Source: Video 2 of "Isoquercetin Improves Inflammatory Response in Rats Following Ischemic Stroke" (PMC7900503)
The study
The authors test isoquercetin, a dietary plant flavonoid, in rat models of ischemic stroke. In the culture model, primary cortical neurons from day 17-18 Sprague-Dawley rat embryos undergo 6 h of oxygen-glucose deprivation (OGD) and then 24 h of reperfusion, with or without isoquercetin at 20, 40 or 80 µg/ml.

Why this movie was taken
It is one of five time-lapse movies used to follow neuron morphology during the 24 h after OGD. The file has no descriptive caption and the frames carry no label. The five movies probably follow the order control, vehicle, then 20, 40 and 80 µg/ml, which would make this the vehicle group (OGD and reperfusion, no isoquercetin), but this is not certain. It is a single grayscale transmitted-light view with a relief-like appearance; no fluorescent marker is described. It has 287 frames; if they span the whole 24 h, they are about 5 min apart. No clock or scale bar is shown.

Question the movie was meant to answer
What happens to the shape, processes and survival of the neurons over the 24 h after OGD in this treatment group?

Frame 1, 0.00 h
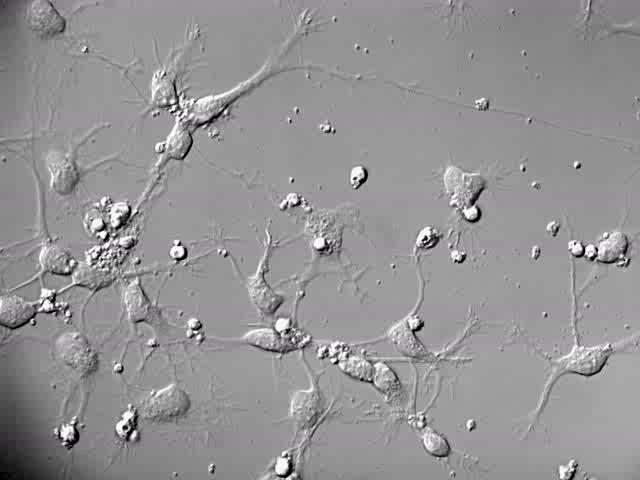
These are embryonic rat cortical neurons growing as a sparse network on a flat substrate. Each soma supports branching neurites whose microtubules carry cargo to and from the tips, where actin-rich growth cones explore for partners. Maintaining this shape depends on ATP, which drives the ion pumps, transport and cytoskeletal turnover. In other work, OGD depletes ATP, so neurons depolarise, glutamate accumulates and calcium enters; restored oxygen and glucose then bring oxidative and mitochondrial stress. Death can therefore be fast and lytic or delayed and apoptotic, and the movie asks which neurons keep their processes and survive, probably without isoquercetin.

At the start the population is mixed. Many neurons still have smooth-edged, adherent somata and continuous neurites, including a long thin process, probably an axon, crossing the upper field, and several tips end in splayed, growth-cone-like fans. These cells have kept their membranes and cytoskeleton largely intact. Among them lie compact, highly refractile bodies and clusters of spherical fragments, probably dead cells and apoptotic debris, some stuck to living somata and neurites. One flattened, coarsely granular cell near the centre looks injured, though it could be a spread glial cell. A single frame cannot separate OGD damage from losses at plating.

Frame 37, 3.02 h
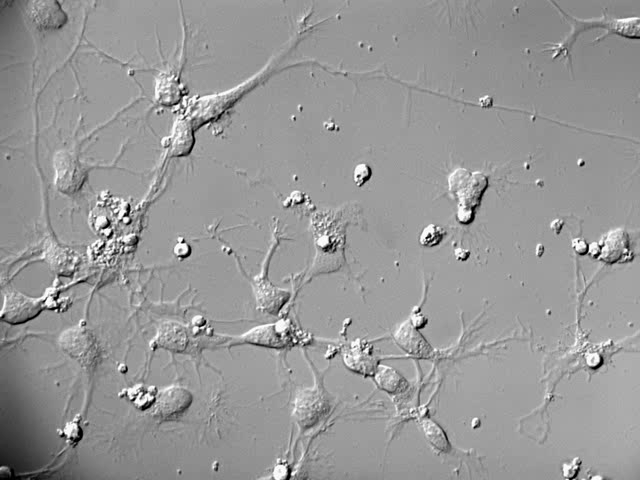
Death and outgrowth now run side by side, so the neurons' fates diverge cell by cell. The isolated neuron on the right keeps a smooth, spread soma for about two hours, contracts from about 2.5 h, and by 2.8-3.0 h is a refractile ball among small fragments, with thin, irregular neurite remnants still attached to the substrate. This abrupt shrinkage and fragmentation after a quiet delay fits apoptosis better than swelling and lysis, though shape alone cannot establish caspase activity.

Other neurons clearly still have working motors and cytoskeleton. The soma just below the large debris cluster migrates out to a small group of refractile spheres, reaching them by 2.5-3.0 h and putting out new fine branches, probably by actomyosin and microtubule-based translocation; by 3.0 h it has begun to flatten beside them. Neurites at the upper left lengthen and branch, and a neuron enters at the upper right led by a splayed growth cone. Elsewhere, a process that reached up to a refractile body has thinned and withdrawn, leaving that body detached. Probably each cell's remaining ATP and calcium control, rather than a uniform insult, sets its outcome.

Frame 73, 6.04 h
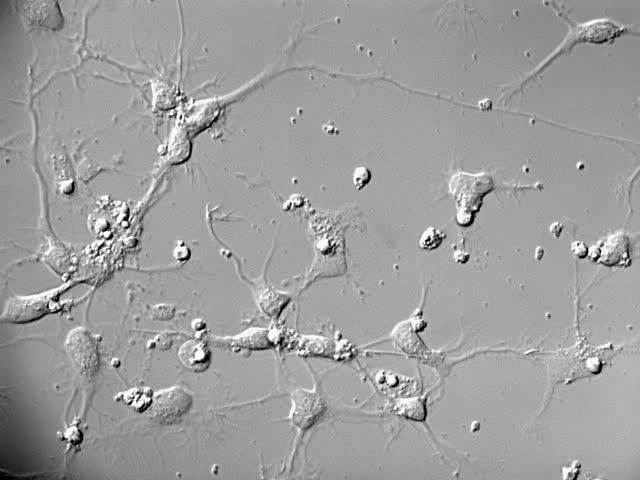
Delayed death now takes three more neurons, nearly synchronously, while neighbours keep migrating. The soma above the debris cluster contracts by 4.0 h and by 4.5 h is a refractile ball, later beside a flat granular remnant; most of its neurites vanish. The neuron that had just migrated to the refractile spheres dies beside them: its nucleus shows dense crescents at 3.3-3.4 h, is a bright sphere by 3.5 h, and by 4.0 h lies in a rounded, swollen envelope among broken neurites. Active migration therefore did not mark it as a survivor. In other cultures, most migrating neurons that touched free corpses died, usually within four hours (PMC3312890), so contact might have contributed, though OGD damage alone could do the same. A third, in the chain's right half, condenses at 4.0 h and shows two dense spheres by 4.5 h. Condensation suggests apoptotic chromatin collapse, but the swollen envelope suggests membrane failure followed, so the mode is probably mixed. These remains resemble the central granular cell, favouring a corpse over glia there.

The third neuron's chain partner then glides along a neurite toward the adjoining soma, and a lower neuron moves up beside the two-sphere corpse. The upper-right neuron's leading process reaches the long axon, so its motility machinery still works.

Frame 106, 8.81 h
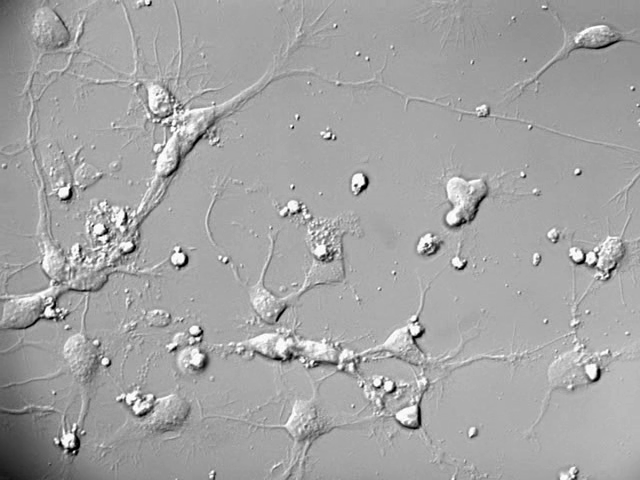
Loss of neurons continues, now mainly by contraction of one cell, while survivors rearrange their contacts. The neuron beside the two-sphere corpse rounds by 7.0 h, pulls away along its lower neurite as a spindle by 7.4 h, and then shortens into a smooth, refractile wedge by 8.8 h, its lower process reduced to beaded fragments. The spindle phase looks like migration, but lasting collapse and neurite beading suggest that its cytoskeleton is failing, probably early in delayed death; its membrane has not visibly ruptured. The granular soma near the right edge also narrows from about 7.9 h.

The lobed cell to the right of centre withdraws its side process, leaving fine strands that are probably retraction fibres. The refractile body stuck to its lower end since the start, probably a corpse, swings to the side of that end by 7.6 h, so the cell is probably pulling on it.

Elsewhere, the two chain somata draw closer and extend fine protrusions, while the neuron above them loses its link to the chain but keeps its long process. The long axon gains short side branches and the upper-left arbor becomes denser, so these neurons can still support actin and microtubule assembly. The upper-right neuron's leading process makes no further advance at the axon.

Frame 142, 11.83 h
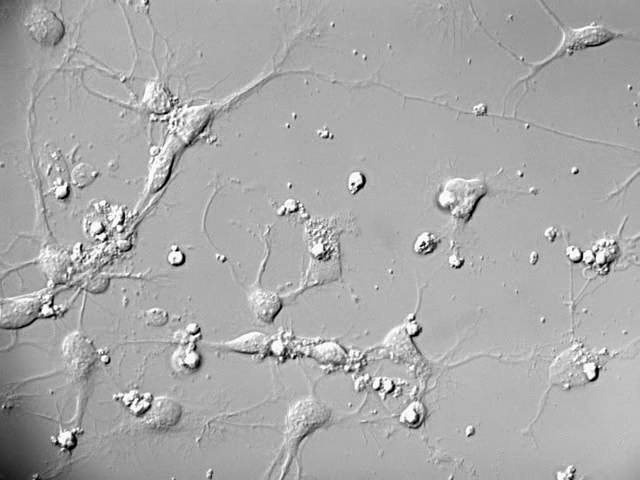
Death and repair still run side by side, and the contracted wedge-shaped neuron now completes its collapse. It stays compact until about 10.8 h, then by 11.8 h is a dense body in a rounded, swollen envelope, like the corpse of the neuron that migrated and died at 3.5-4.0 h. This supports delayed death with condensation first and membrane failure later. The granular soma near the right edge breaks into refractile blebs between 9.3 and 9.8 h, probably also dying. The lobed cell keeps its smooth outline and fine marginal protrusions while the refractile body from its lower end travels up its side, reaching the lobe's margin by 10.8 h and starting to ride onto it by 11.8 h. The cell is probably hauling a corpse by actin-driven surface movement, as a gathering astrocyte does in other cultures (PMC3312890), though its type is unknown.

Survivors remain motile. The two chain somata separate, and the left one becomes a spindle, with a thin process reaching past the migrated neuron's corpse by 10.8 h. The lower soma on the upper-left fascicle slides toward the debris until 10.3 h, then partly returns, so its traction is reversible. The upper-right neuron branches and its process again meets the long axon. The central looped neuron's growth cone branches and then simplifies without net advance.

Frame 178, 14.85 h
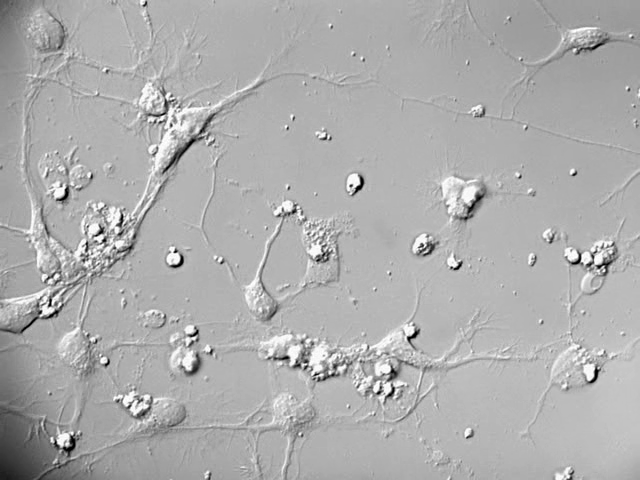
Delayed death reaches both remaining chain somata. They stay smooth until about 12.8 h, then the right one condenses into a refractile ball by 13.8 h, while the left one roughens and breaks into blebs by 14.8 h. Their nearly synchronous loss might reflect shared contacts or toxic debris, but could equally be coincidence. The fragmented corpse near the right edge gains a pale, rounded swelling, and so do the two-sphere remains, about ten hours after they condensed, probably through late membrane failure.

The wedge-shaped neuron's corpse is drawn up past the two-sphere remains toward the small soma at the chain's right end between 13 and 14.8 h, probably hauled by that neuron's attached, contracting neurites. The lobed cell carries its refractile body across its surface, from the left lobe at 12.8 h to the right lobe by 14.5 h, and keeps its outline and fine protrusions; the dense look comes from this cargo, not from shrinkage. Whether the body is engulfed or only on the surface cannot be told.

The central looped neuron elongates, and its thickened, straightened process reaches the debris by about 14.3 h. Its thin second process touches the fascicle at 14.3 h and withdraws within half an hour, a brief exploratory contact. The lower fascicle soma rejoins its partner, so motility persists. The long axon is faint beyond its side branches, but its distal part is not beaded.

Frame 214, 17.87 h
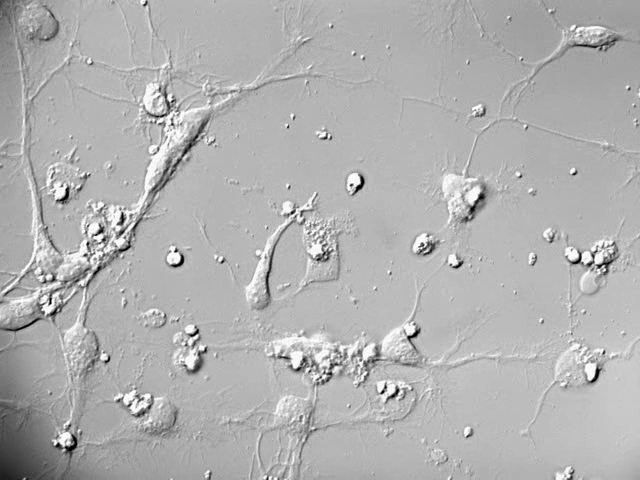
Visible deaths pause in this interval: no further soma clearly collapses, and the survivors mainly remodel. The small neuron at the chain's right end pulls away from the debris, becomes a smooth oval by 15.9 h, then spreads back into a triangular soma by 17.9 h. Its recovery shows that rounding can be reversible, probably through shifting actomyosin tension and adhesion. Meanwhile the wedge-shaped neuron's corpse merges into the chain's debris, and the respreading soma comes up against it by 17.9 h. The central looped neuron becomes a slender spindle as its soma narrows into the thickened process, whose branched tip passes the debris, consistent with nuclear translocation.

The upper fascicle soma elongates, and a branch of its arbor ends in a growth cone. From about 17.4 h a new process links the long axon to the lobed cell: it appears within five minutes as a hair-thin strand, then thickens, draws the cell's margin into a peak, and slides along the axon toward the upper-right neuron's contact. The link therefore probably bears tension; I cannot tell which cell made it. The long axon itself is continuous by 15.9 h and faint again at 17.9 h, so it had not lastingly broken.

Other connections are lost: the thin process left of the looped neuron reaches a side branch to the fascicle at about 15.4 h, then fades along its upper part, probably by retraction or local degeneration.

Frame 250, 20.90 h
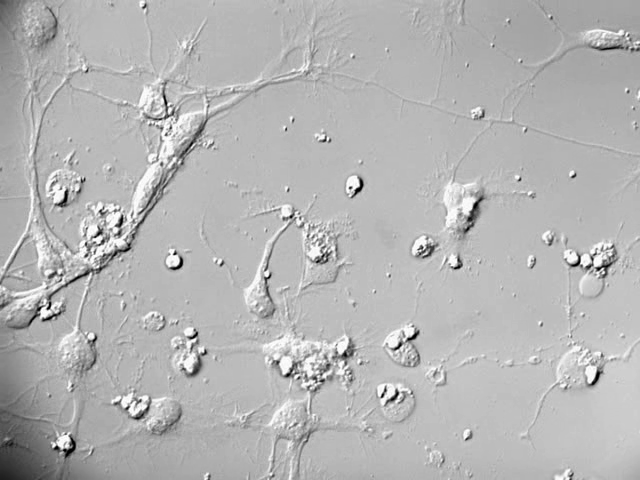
Delayed death resumes, taking the small neuron at the chain's right end, so its respreading by 17.9 h was only a temporary recovery. Its soma presses against the wedge-shaped neuron's corpse from about 18.0 h, keeps a triangular shape until 18.5 h, condenses from 18.7-18.9 h, and by 20.9 h is a dense mass and granular cytoplasm inside an oval envelope. Death within an hour of renewed soma contact resembles the contact-induced death reported elsewhere (PMC3312890), but it had lain against other debris for hours before, so timing alone is weak evidence. Its processes fail with it: the neurite toward the right-hand corpse becomes beaded and broken, leaving an isolated knot at its branch point, as expected when axonal microtubules and transport collapse.

Survivors still remodel. The long axon stays continuous with the upper-left arbor and gathers several parallel strands. The fascicle's lower soma again slides away from its upper partner toward the debris, as it did near 10 h. Above the central debris, fine processes, probably from the neuron below, briefly reach the granular corpse and then shorten.

The looped neuron's soma widens again and stops advancing into its process, though its tip sends out a new branch. The lobed cell keeps its corpse, its outline and its link to the long axon.

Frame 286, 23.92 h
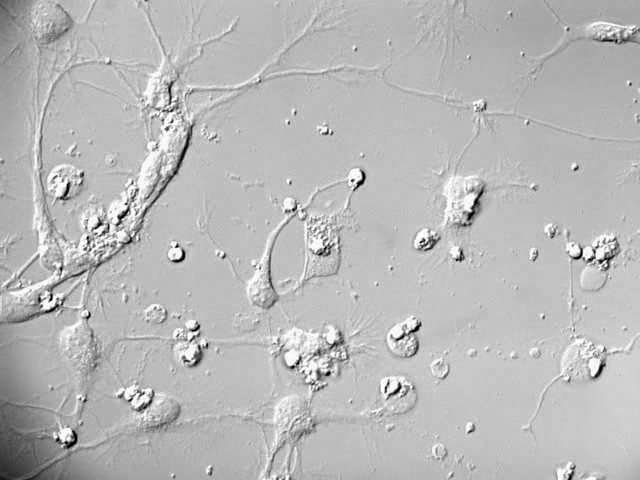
No further soma clearly dies as the 24 h close, and the survivors strengthen some contacts while losing others. The two upper fascicle bodies press back together into one continuous cord, another reversal of the lower soma's sliding. Part of the adjoining debris is strung out along the cord, probably dragged by adherent, moving neurites. The branch beside the long axon separates from it as a thick, splayed arbor, as if the bundle unzips.

A fan of fine, straight processes spreads from the central debris toward the small neuron's corpse from about 21.2 h and persists, so a living process, probably from the neuron below, is exploring through the remains. The looped neuron's tip sends a branch to the refractile body by about 23.5 h, so its actin and microtubule assembly still work. A thin process also becomes distinct past the migrated neuron's corpse from 21.9 h, and the lower-left soma elongates. By contrast, the upper-right neuron's leading process withdraws from the long axon, leaving a faint strand. The small neuron's severed neurite is now only isolated spheres, completing its degeneration. The lobed cell still holds the corpse it moved, with its outline and fine protrusions intact. Most other corpses persist, so there is little sign of phagocytic clearance.

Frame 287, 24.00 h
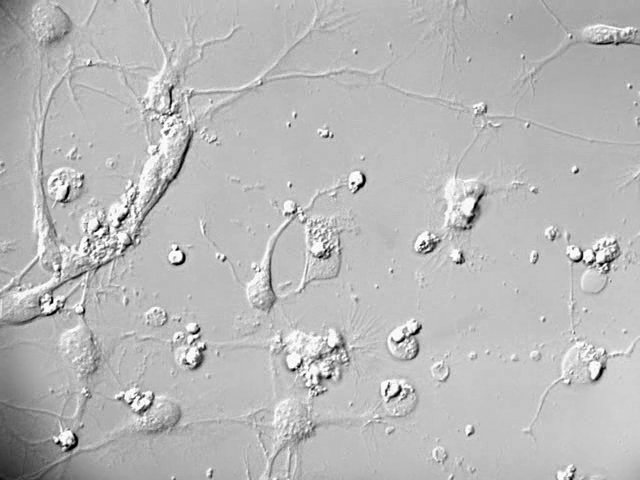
The survivors' finest contacts are still turning over at the end, and no further soma dies in this last step. The refractile body's second strand, which ran down to the granular corpse, has gone. The looped neuron's own branch still reaches that body but is thinner and more crooked, probably because tension was released when the strand detached or retracted; I cannot tell which cell made it. The upper-right neuron's process ends in several fine branches pointing back toward the long axon, so its withdrawal looks like exploratory actin turnover rather than collapse. Fine sprouts also show beneath the lower fascicle.

Over 24 h, then, neurons died one by one or in small, near-synchronous groups, often after hours of normal shape, typically condensing first and sometimes swelling later. Bundled neurons largely persisted, perhaps through mutual adhesion or support. Without a control, this movie cannot say how much of the death OGD caused, or confirm the group.

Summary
Cortical neurons rely on ATP-driven ion pumps, transport and cytoskeletal turnover to keep their somata adherent and their neurites continuous. After OGD, these functions failed cell by cell. The culture already held debris at 0 h. The isolated right-hand neuron collapsed by 2.8-3.0 h, and three others condensed at 3.3-4.5 h, one of them a neuron that had just migrated up to refractile debris. A contracting neuron shrank from 7 h and was dead by 11.8 h, while a cell near the right edge probably fragmented at 9.3-9.8 h. Two touching chain somata died at 13.8-14.8 h, and the small neuron at the chain's right end respread by 17.9 h but condensed from 18.7-18.9 h and was a corpse by 20.9 h. Several dying cells condensed first and later showed a rounded, swollen envelope, as in secondary necrosis, the swelling that follows apoptosis when corpses are not removed (PMC5216131). Meanwhile, the upper-left fascicle persisted and its somata slid back and forth, the long axon stayed connected apart from passing faint stretches, the lobed cell carried a refractile corpse across its surface, and the looped neuron's branch reached a refractile body by about 23.5 h. Some cells therefore kept working motors and cytoskeleton to 24 h.

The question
The movie answers this partly. It shows morphology clearly: about eight neurons, and probably a ninth, shrank, condensed or blebbed, and most of their neurites thinned, beaded or disappeared. The frames at 6.04, 14.85 and 20.90 h show successive losses. The frame at 24.00 h shows survivors with continuous, branched processes, especially in the upper-left fascicle, so degeneration was substantial but incomplete. This fits an untreated OGD group, but cannot identify it. The first movie of the set shows a much denser neurite network, still present at its end, as a control might, but it is denser from its first frame, so the two fields are not matched. Without a matched control, viability dye or caspase reporter, one field cannot give a survival rate, separate OGD from plating or imaging stress, or prove the mode of death. It says nothing about isoquercetin's effect.

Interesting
1. Neurites and somata degenerate on different schedules. The right-hand neuron dies by 3.0 h, yet its lower process still appears as a continuous strand at 24 h, whereas the small neuron's neurite beads within hours. Local axon-degeneration programmes may differ, but the strand could be an inert remnant or another cell's process (low to moderate confidence). Sparse membrane labelling with calcium imaging and SARM1 inhibition would test this.

2. Touching a corpse may help kill a neuron. The migrating neuron condensed within an hour of reaching refractile spheres, the lower neuron began to contract about 1-2 h after moving beside the two-sphere corpse, and the small neuron condensed within an hour of pressing on the wedge-shaped neuron's corpse. In another culture, 21 of 26 neurons that touched free corpses died (PMC3312890). Against this, the fascicle neurons lie against debris and survive, and all these cells shared the OGD insult (low confidence). Adding or removing corpses from uninjured cultures, and tracking many contacts, would test it.

3. Most corpses persist, but they are moved. The chain's remains gather into one compact mass by 20.9 h, probably pulled by living neurites, and the lobed cell transports a corpse from its lower end over its left lobe to its right without fragmenting (high confidence for movement, low for engulfment). Its stationary body and restless fine protrusions would suit an astrocyte, but its type is not shown. Staining for GFAP, Iba1 and a neuronal marker, with a membrane label to show engulfment and myosin II inhibition, would separate these explanations.

